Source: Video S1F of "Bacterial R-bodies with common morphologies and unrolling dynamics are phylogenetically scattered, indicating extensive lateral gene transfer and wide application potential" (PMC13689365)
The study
R-bodies are large protein inclusions made inside some gram-negative bacteria, in which a ribbon is rolled into a spiral; they are known to change shape in response to chemical triggers such as pH. The authors isolate R-bodies from several species and compare their form, their genes and how they behave when the surroundings change.

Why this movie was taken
It is one of a set of light microscopy recordings used to follow single R-bodies over time after a trigger. This one shows R-bodies isolated from the free-living bacterium Acidovorax avenae, outside cells, between cover slips in liquid, with acid as the trigger (in the methods, 1 M HCl added in a volume equal to the sample). Phase contrast, 40x oil objective, no stain or fluorescent marker; single panel. Recordings were made at 60 or 120 frames per second; which was used here, and whether playback is slowed, is not stated. No clock is printed. Printed scale bar 10 µm.

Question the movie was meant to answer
Does the shape or length of an isolated R-body change after acid is added, and if so, how and how fast?

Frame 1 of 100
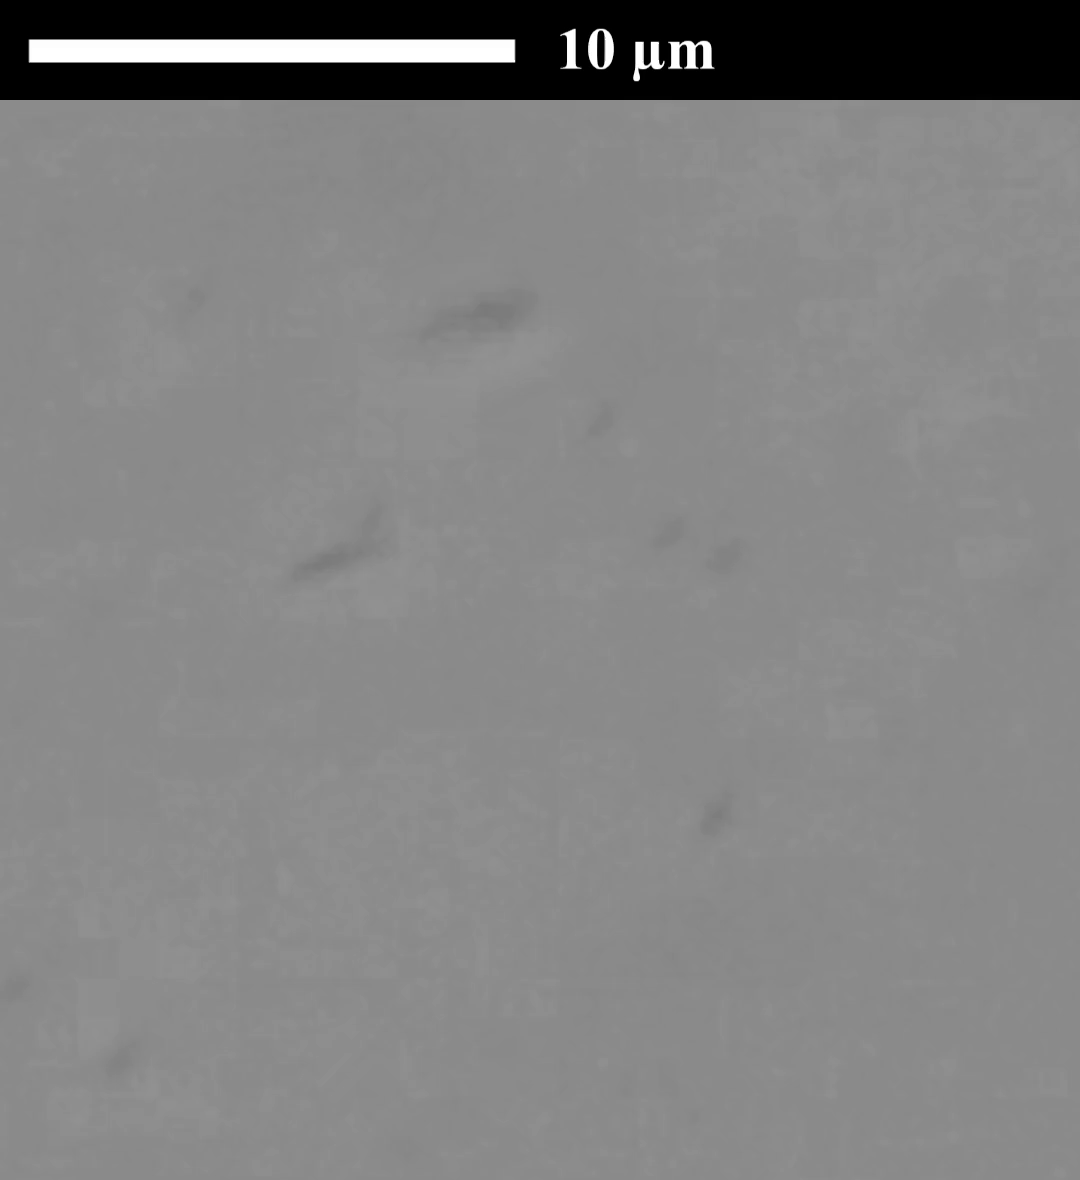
R-bodies are protein springs: small Reb proteins assemble into a long, tough ribbon that winds into a hollow roll inside the bacterium. In the best-studied case, from Caedibacter living in Paramecium, acid in the host's food vacuole makes the roll shoot out into a tube many micrometres long, rupturing the bacterium. That change needs no ATP, because protonation switches the ribbon between two stable shapes, and it reverses when pH rises. What R-bodies do for a free-living plant-associated bacterium such as Acidovorax avenae is much less clear. Here they are outside cells, so any response to acid must come from the protein itself and not from metabolism.

Most candidate R-bodies are now compact, scattered dark bodies under about 1 µm long, a size that fits rolled ribbons, although the coil itself is not resolved. Two larger bodies measure roughly 2–2.5 µm, one of them with a faint side arm; they could be clustered R-bodies, partly extended ones or leftover cell material. Nearly all share one slant, so drift blur in flowing liquid may be stretching their apparent length. No long tube is visible, but a single frame cannot show whether acid has reached them yet.

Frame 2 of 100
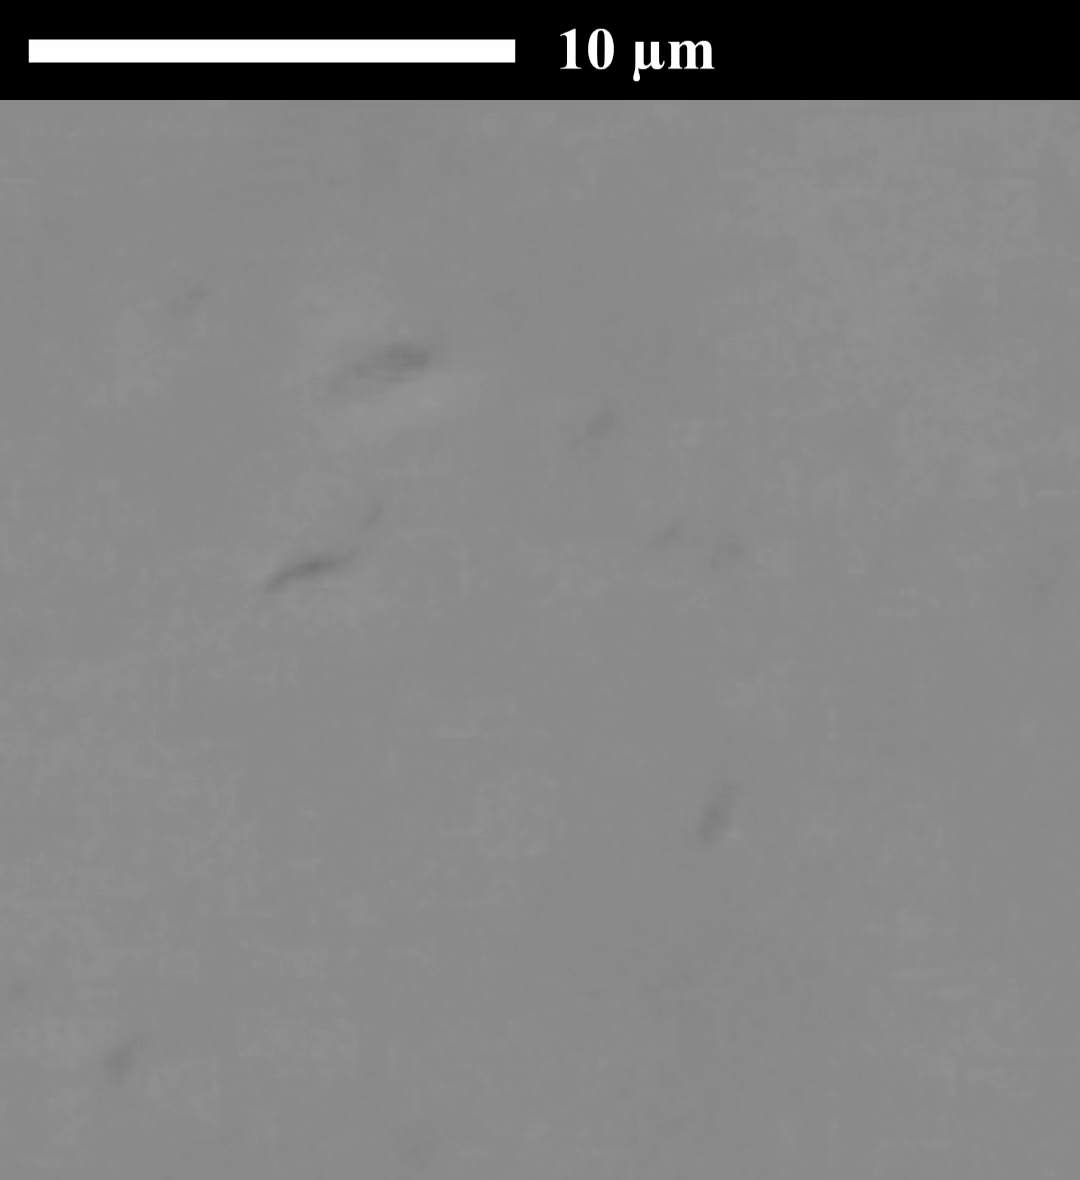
The two larger bodies are being carried by liquid flow, with no sign of a shape change. Both move the same way, the upper by about 2 µm and the lower by about 0.7 µm, and each stays roughly 2–2.5 µm long. Isolated R-bodies have no motor, and Brownian motion would rarely carry two bodies this far in parallel within one short frame interval. Flow is therefore the likely driver, perhaps from the acid being added. The slower body probably lies nearer the glass, where liquid drags.

The small compact bodies stay put, so they are probably stuck to the cover slip, though fixed marks in the optics would look the same. The "side arm" noted earlier also stays behind as the lower body moves off, so it is probably a separate small body that happened to overlap. The stationary bodies keep their slant too, so drift blur cannot explain it for them. Nothing has visibly unrolled, but flow does not prove that acid has arrived.

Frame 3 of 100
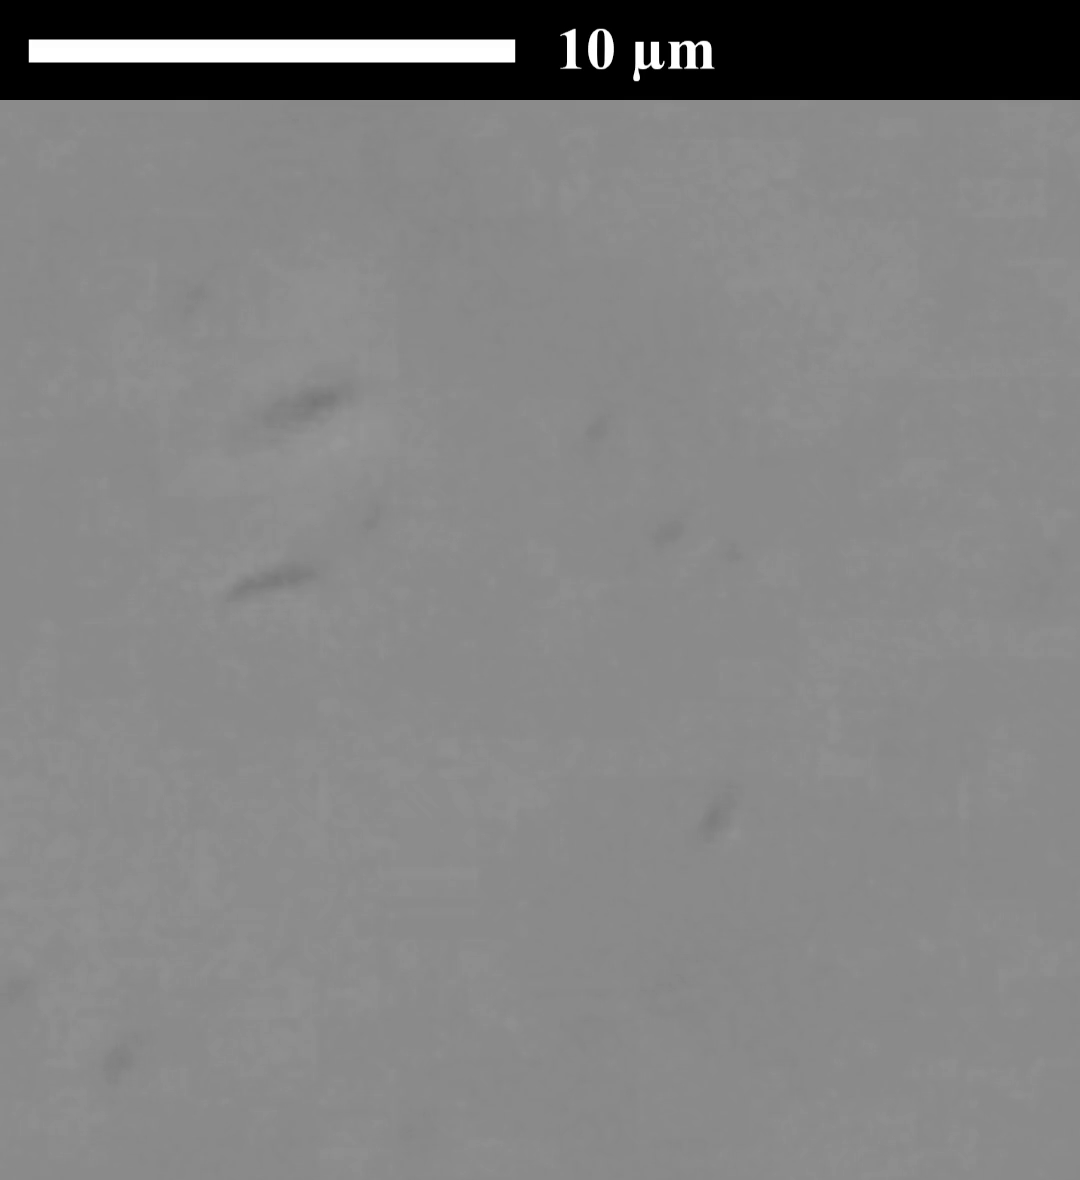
The R-body candidates show no acid response over this interval; steady flow keeps carrying the two larger bodies. They repeat almost the same steps as before, about 2 µm for the upper and 0.8 µm for the lower, in nearly the same direction. Brownian motion would not repeat like this. The upper, faster body also looks softer, which fits it riding higher in the liquid and out of focus, although motion blur could contribute.

Each mobile body lies roughly along its own path, as elongated particles tend to do in shear. Blur would produce the same alignment and could lengthen the upper body, but the lower one is about 2 µm long and moves less than half that, so it is probably truly elongated. Its slightly flatter tilt is too small to count as bending or unrolling. The small bodies stay in place and compact, so either acid has not reached them or they have not responded.

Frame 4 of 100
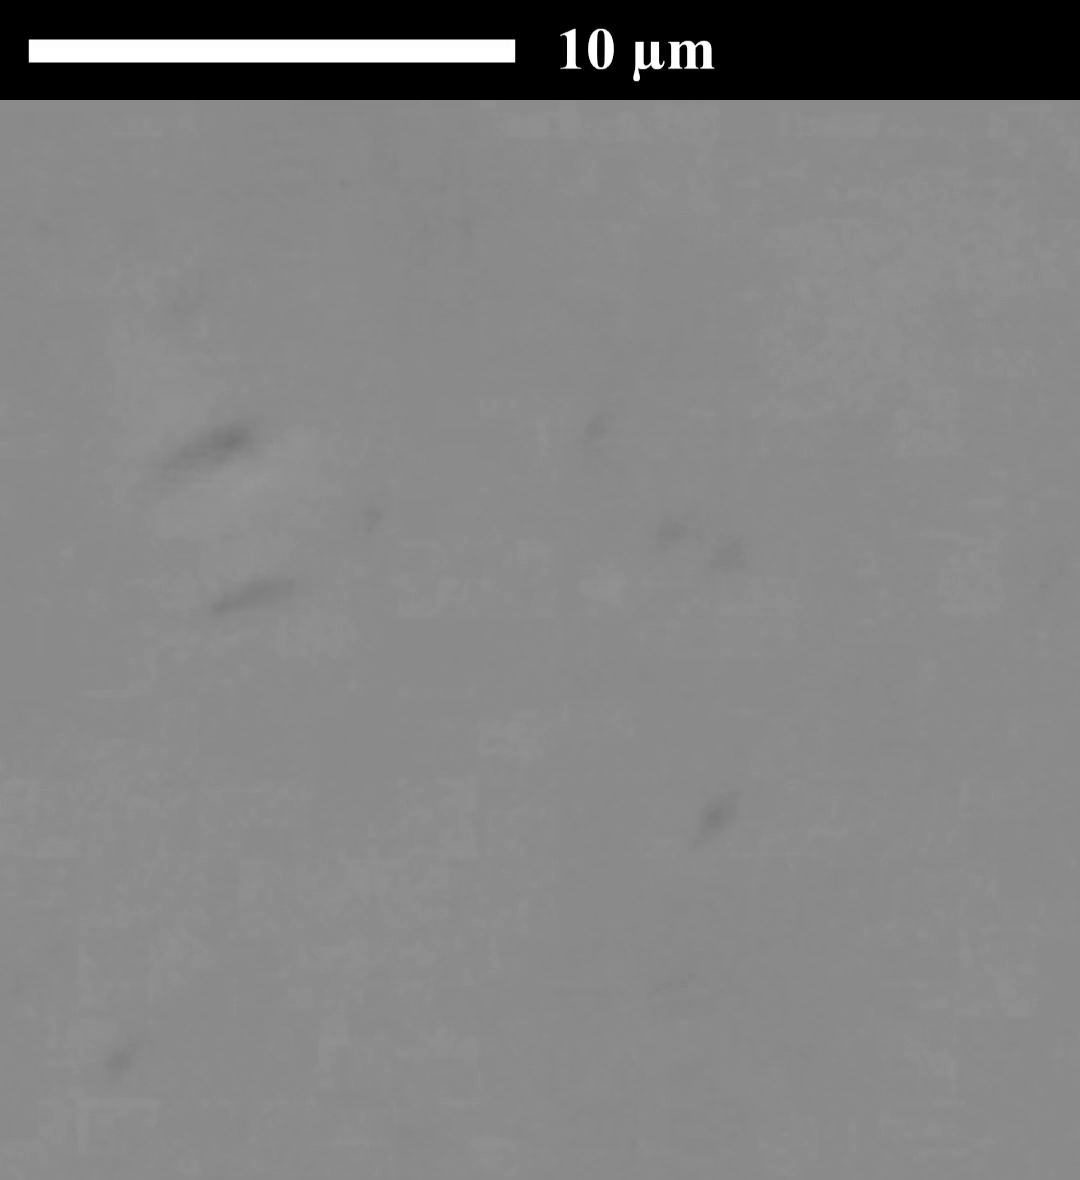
The R-body candidates still show no acid-driven extension; what differs now is how flow carries the two mobile bodies. The upper one moves another 2 µm or so along the same path, while the lower advances only about 0.5 µm, less than its previous 0.8 µm. Liquid flow that slowed overall should have slowed both, so the lower body is more likely drifting closer to the glass or starting to drag on it. Its softer outline fits a small change in height, but one step is weak evidence.

Both bodies keep their length, roughly 2 µm. The upper one is darker at its trailing end and fades toward its leading end, as it did before. It may be tilted through the focal plane, or be a compact roll with a thinner extension, and these frames cannot separate the two. The small bodies remain in place, and their slight changes in contrast are no larger than frame-to-frame flicker, so they give no sign of unrolling.

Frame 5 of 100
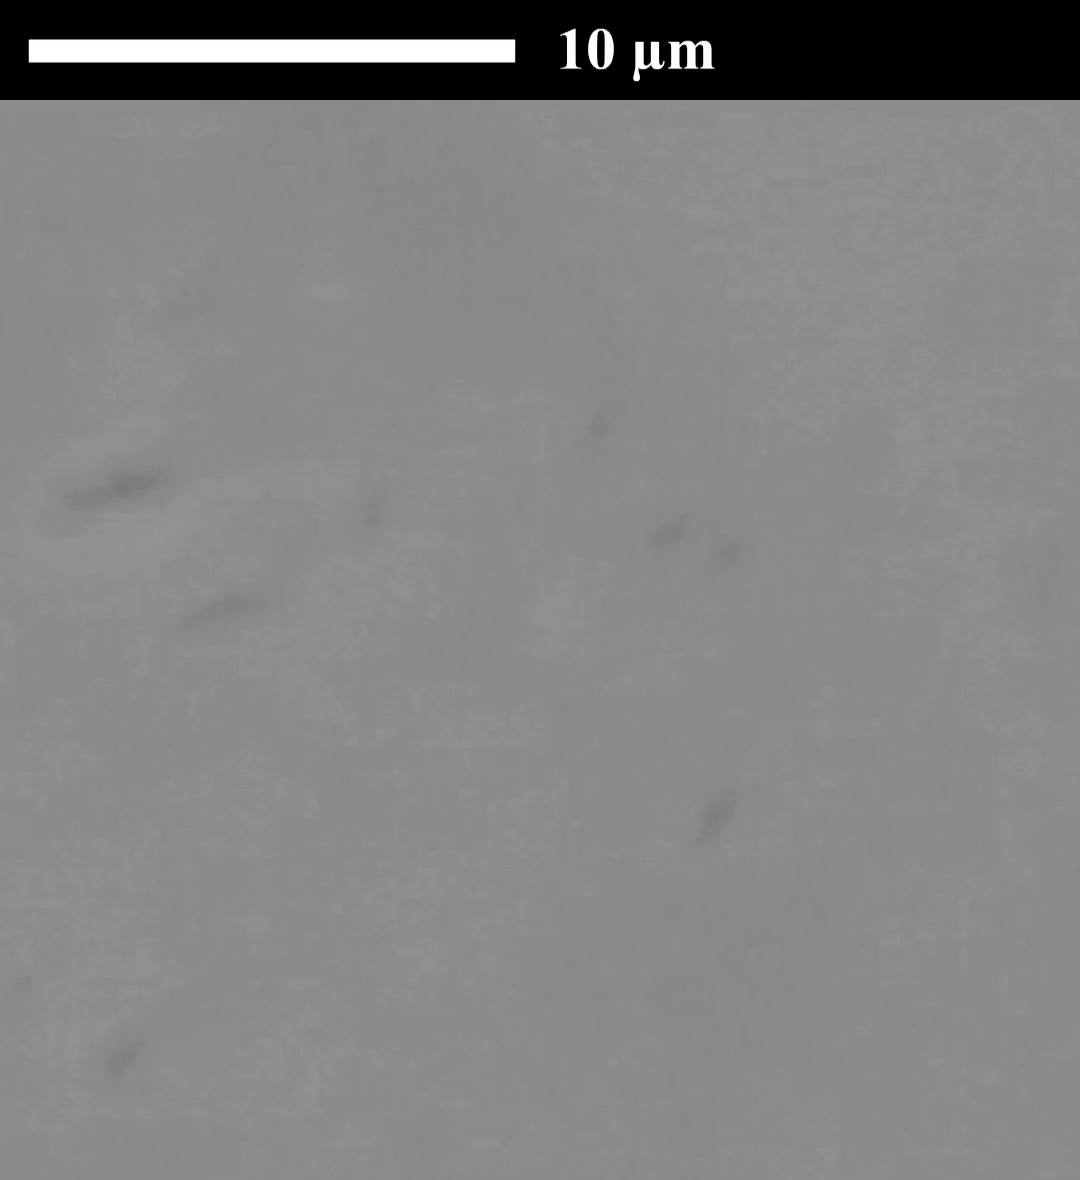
The two mobile bodies are still being carried by flow, and none of the R-body candidates shows an acid-driven change in length. The upper body moves another 2 µm or so and stays about 2 µm long. The lower moves about 0.7 µm, close to its earlier steps, and stays just under 2 µm. That recovery weakens my last note's suggestion that it was sinking toward the glass or dragging on it; the short step was probably ordinary jitter. Its fainter outline could still reflect a small shift in focus.

The upper body now lies flatter than its own path, which motion blur alone would not produce, so it is probably truly elongated and being turned by shear or Brownian rotation. Its darkest part also sits nearer the middle than the trailing end, which favours changing tilt or focus over a compact roll with a fixed thin extension. The small bodies remain in place and compact, with no sign of unrolling.

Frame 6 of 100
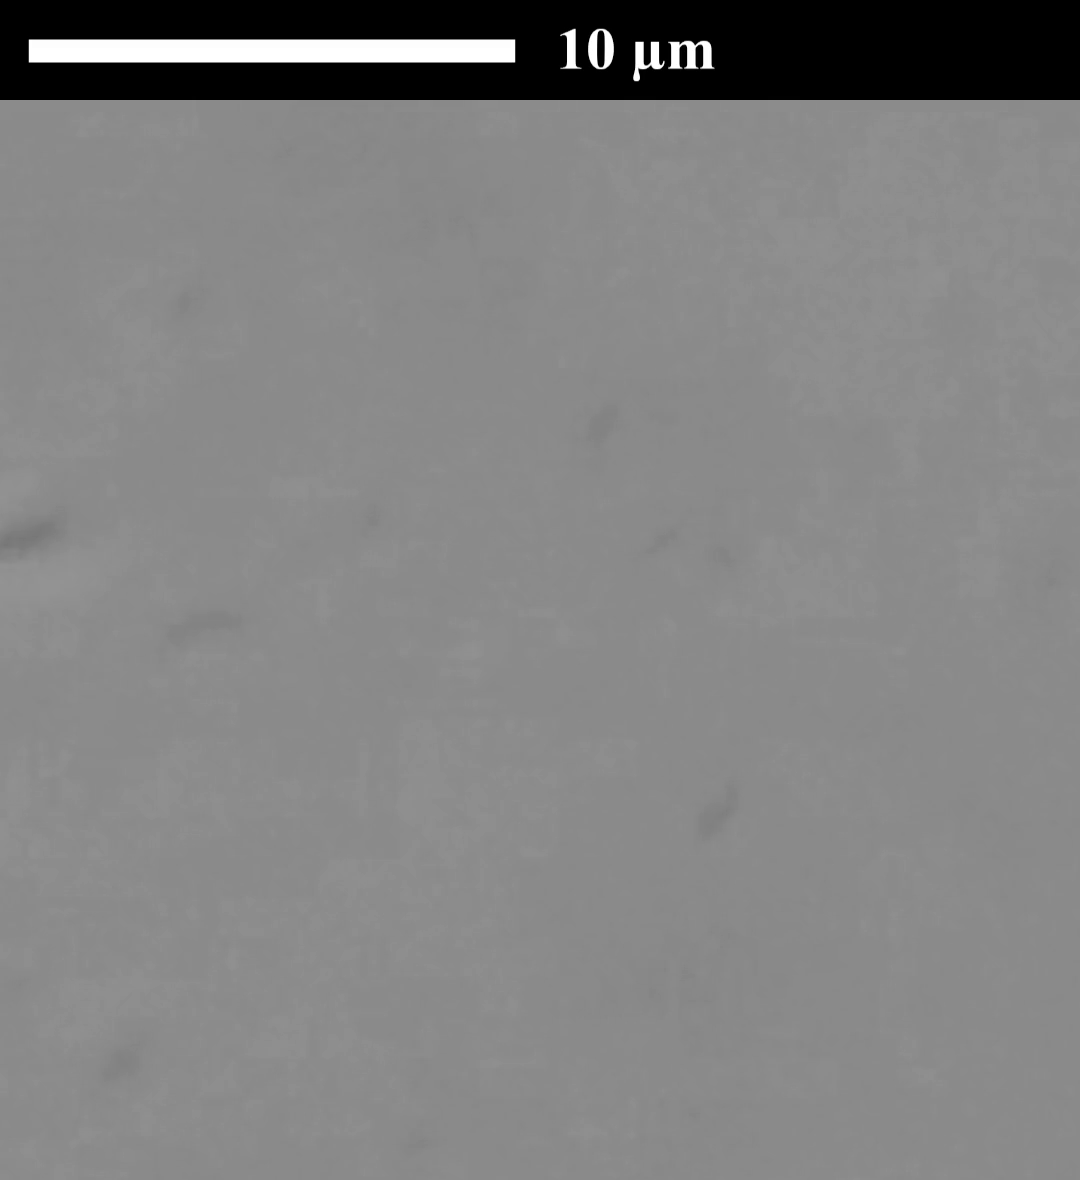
Flow is carrying the upper mobile body out of view before it shows any acid response. Its trailing end advances another 2 µm or so and its front is now past the edge of the field, so its shorter appearance is not contraction. The visible part again lies close to its path, so the flatter tilt seen last time was probably a brief wobble rather than the start of a steady turn.

The lower body moves about 0.6 µm, within its usual range. It appears slightly shorter, about 1.6 µm, and gently bowed, but it is also fainter. Tilting or leaving focus would hide its ends, so this is weak evidence for the ribbon bending or recoiling, and it is opposite to the lengthening expected if acid unrolled it as in Caedibacter.

Among the small, stationary bodies, one looks longer while a neighbour looks shorter and fainter. These small, opposite changes resemble contrast flicker more than a shared response to acid.

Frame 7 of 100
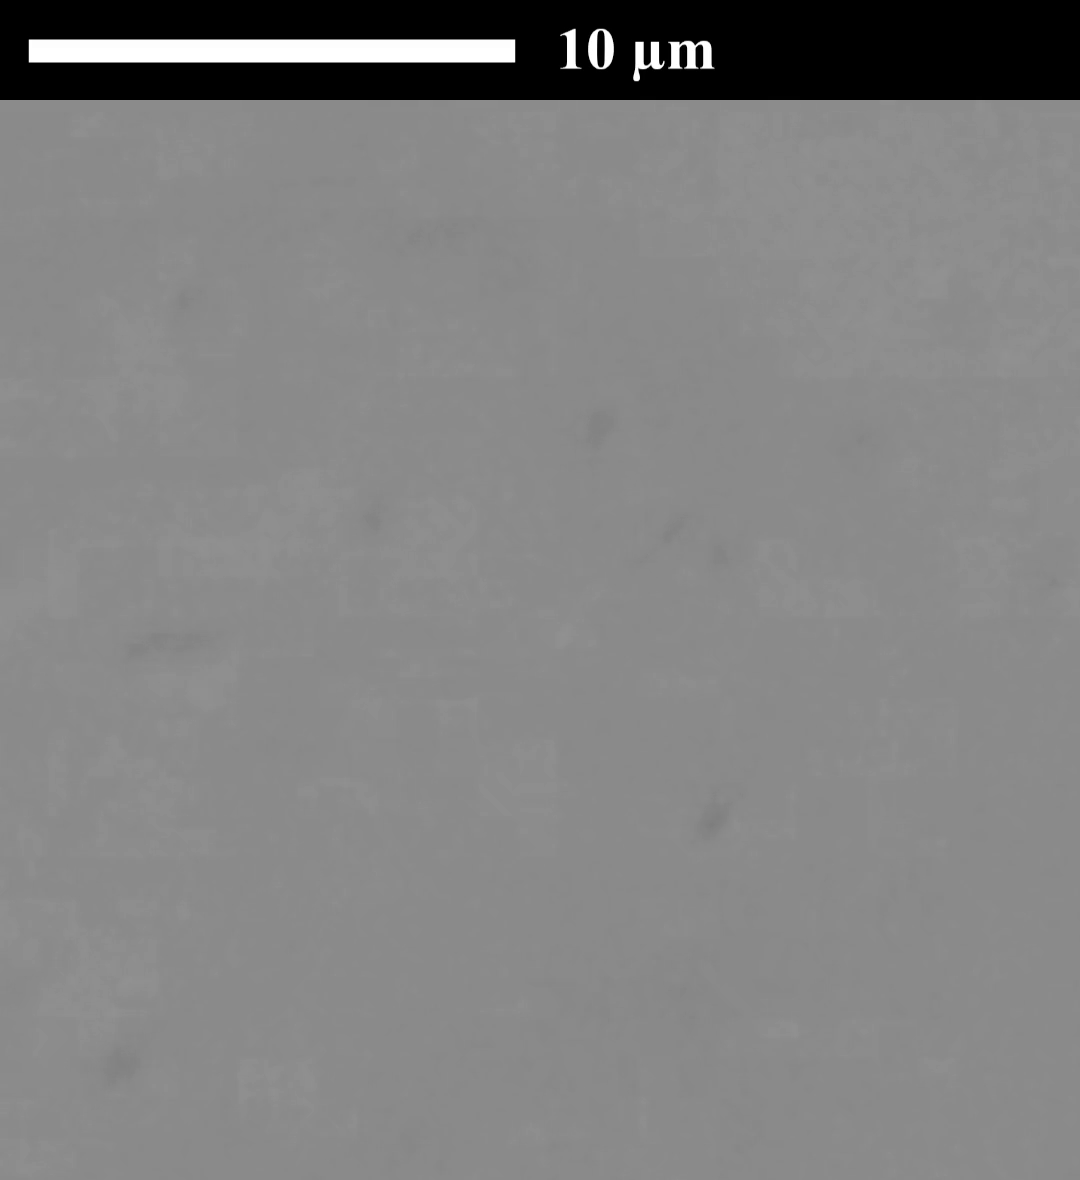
Flow has now carried the upper mobile body out of view, leaving the lower one as the only large R-body candidate that can still be followed. It drifts another 0.7 µm or so, its usual step, and measures about 1.9 µm again, without the clear bow seen last time. Such a quick return suggests that the earlier shortening and bend came from tilt, focus or poor contrast rather than from recoil of the ribbon. Regaining its former length is not extension either.

This body now lies flatter than its path, which blur along the path would not produce. It is therefore probably a truly elongated particle being turned by shear or Brownian motion.

Among the stationary bodies, one of the central pair seems to gain a thin, faint tail, reaching about 1.4 µm, while others look slightly shorter. A partly unwound ribbon could look like that, but the tail is close to the noise and would have to persist to count as an acid response.

